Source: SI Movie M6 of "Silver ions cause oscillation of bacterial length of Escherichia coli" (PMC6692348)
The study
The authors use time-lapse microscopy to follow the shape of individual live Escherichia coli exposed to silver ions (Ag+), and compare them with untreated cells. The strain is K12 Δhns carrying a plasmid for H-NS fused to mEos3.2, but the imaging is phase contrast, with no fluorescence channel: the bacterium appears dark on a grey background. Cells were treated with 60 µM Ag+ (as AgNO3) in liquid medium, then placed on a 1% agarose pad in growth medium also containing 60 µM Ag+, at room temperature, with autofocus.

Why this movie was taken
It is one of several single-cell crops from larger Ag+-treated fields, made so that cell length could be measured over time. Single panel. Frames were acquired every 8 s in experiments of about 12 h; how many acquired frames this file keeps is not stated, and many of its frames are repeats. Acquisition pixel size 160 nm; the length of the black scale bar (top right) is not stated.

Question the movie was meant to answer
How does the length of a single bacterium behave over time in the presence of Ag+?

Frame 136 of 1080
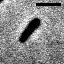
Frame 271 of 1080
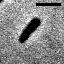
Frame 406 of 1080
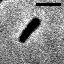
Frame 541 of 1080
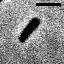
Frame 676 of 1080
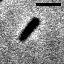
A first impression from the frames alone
Repeated reversible shortening and re-lengthening with almost no net growth under Ag+. Seen: the notes' measurements show lows near frames 157, 380, 435-515 and 676. Highs fall near 245, 410, 600 and 945. The larger swings are 4-7%, against single-frame scatter of about 0.8%, and the end is within about 1% of the start. Established: inserted side wall should add length monotonically, and water alone equilibrates across the E. coli envelope quickly. Inference: swings lasting dozens of frames would be paced by slow solute loss and recovery through an Ag+-stressed membrane, so turgor would rise and fall instead of collapsing once. Changes in the cell's tilt on the pad remain the main alternative, and the swings are only one to two acquisition pixels.

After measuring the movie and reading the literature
Silver-treated bacterium repeatedly shrinks and lengthens again
Over 12 hours in silver, one E. coli cell shortens and re-lengthens several times by about 4-7% with almost no net growth, which is the published headline result for this very movie; my added measurement is that the cell also becomes very slightly thinner when it shortens and wider when it lengthens.

What could not be tested comes first: there is no dead-cell control, no z-stack or envelope label, and no readout of turgor, potential or leakage. The cause of the swings is therefore untested here.

A growing bacterium should get longer, because new side wall adds length and is not taken back. The cell in this movie instead shortens and re-lengthens through 7 half-swings of 0.14-0.31 µm over 12 hours in silver and ends within about 1% of its starting length. A static cell with the same noise gives a total range of 0.08 µm against 0.33 µm here. My single-frame scatter, 1.8%, is larger than the first reader stated, but each swing lasts dozens of frames.

This is the published result. The source paper is titled for it and Fig. 1C plots this same movie; my trace at its eight labelled turning points matches with r = 0.97, though my lows are shallower. Two other silver-treated cells, M4 and M7, swing too (10 and 15 half-swings), and two untreated cells, M13 and M14, do not. All three silver cells come from one field, and the untreated movies last only 80-112 minutes. The paper's own Fig. S1 shows short dips in untreated length curves, so untreated traces are not perfectly smooth.

The addition concerns tilt, which the first reader named as the main alternative. Tilt shortens the image with little thinning: a simulated 7% squeeze, even blurred, changes width by at most 0.011 µm. Measured width follows length in 31 of 32 half-swings across the three cells, 30 beyond 2 SD and none opposite beyond 2 SD. In this movie the width change is 0.014-0.036 µm, about a tenth to a quarter of a camera pixel. The strain ratio is about 0.4-0.5.

Some measurements go against me. Blur produces a similar width-length slope; it is rejected as the main cause because edges would have to be several times wider than seen. One pole is slightly blurrier at the lows, and the two poles move unequally, which leaves room for some tilt. Halo brightness is partly shared between cells, although their lengths are not synchronised.

So the length swings are most likely real, and in these three cells they look like whole-cell size changes. Solute or turgor loss and recovery is the most natural inference, since osmotic recovery in E. coli takes 15-20 minutes to hours (PMC3325977) and the correlation time here is 40-45 minutes. The authors propose a predator-prey balance of growth and damage; the movie does not exclude it.

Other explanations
1. Tilt on the pad (about 10%). SEEN: simulated 7% axial shortening with added blur of up to 1 px gives a width change of only -0.011 to +0.001 µm, against -0.022 to -0.035 µm at the three measured shortenings; the same sign is found in 31 of 32 half-swings. Geometry: 7% needs about 22 degrees, about 1.7 µm pole height difference. For: one pole is blurrier at lows (2.06-2.18 vs 1.75-1.96 px), which the simulation would also give for a small blur; the other is not (1.49-1.55 vs 1.54-1.64). The tilt simulation is a 2-D squeeze, not a phase-optics model, so tilt as a contributor is not excluded.
2. Defocus (about 5% as main cause). For: blur gives a similar dW/dL (-0.05/-0.36 px at sigma 1 px). Against: a 2-px loss needs sigma above 2 px and edges wider than 4.4/6.2 px; measured about 1.5/2.1. Cells are unsynchronised.
3. Threshold or illumination drift (under 5%). For: background falls over the first ~60 frames with an apparent area rise. Against: the swings come later and survive locally normalised edges.
4. Real wall growth between turgor-loss episodes (about 20%, overlaps with the best explanation). For: M4 falls faster than it rises (-0.021 vs +0.010 µm/min). Against: M6 is nearly symmetric.
5. Authors' predator-prey growth/damage model: simulates a length quantity in arbitrary units; Fig. 4 plots no width. Not tested or excluded by the movie.

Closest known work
Nearest: PMC6692348 (opened): same movie and same length observation. What is left as new is only the in-phase width change (31 of 32 half-swings, 3 cells) and the test against tilt.
PMC3325977 (passages opened): E. coli volume, length and radius fall on hyperosmotic shock and recover in 15-20 min plus a slower phase of hours. Same kind of reversible size change; differs in being imposed from outside, once, without silver.
PMC8418109 (passages opened): length contraction after hyperosmotic shock on agarose pads; no repeated swings.
PMC11928028 (abstract only): membrane-potential oscillations in E. coli biofilms; electrical, not size.
PMC6298785 and PMC11774018 (abstracts only): single-cell LL37 responses; the abstracts mention no repeated size swings.
The 8 searches found no other paper on repeated size swings under silver.

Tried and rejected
Halo brightness as a density readout: falls as length rises (r -0.68 M6, -0.70 M4, -0.87 M7) but is shared between same-field cells (r 0.60, 0.20, 0.43), so not relied on.
Uniform edge shift: would give dW/dL of 1; measured 0.08-0.16 in M6.
Tilt-like squeeze plus blur: width change too small.
Slow-rise/fast-fall ratchet: M4 only (skew -1.6), not M6 (0.18) or M7 (-0.23).
Width-length lag: 1-2 kept frames, within smoothing.
M12 five-cell synchrony: viewed, cells touch, not quantified.
My first draft said width falls at every major low without an event count; replaced by the count in a check.
Folder other11 was already in the sandbox; not used, to stay within the five-movie limit.

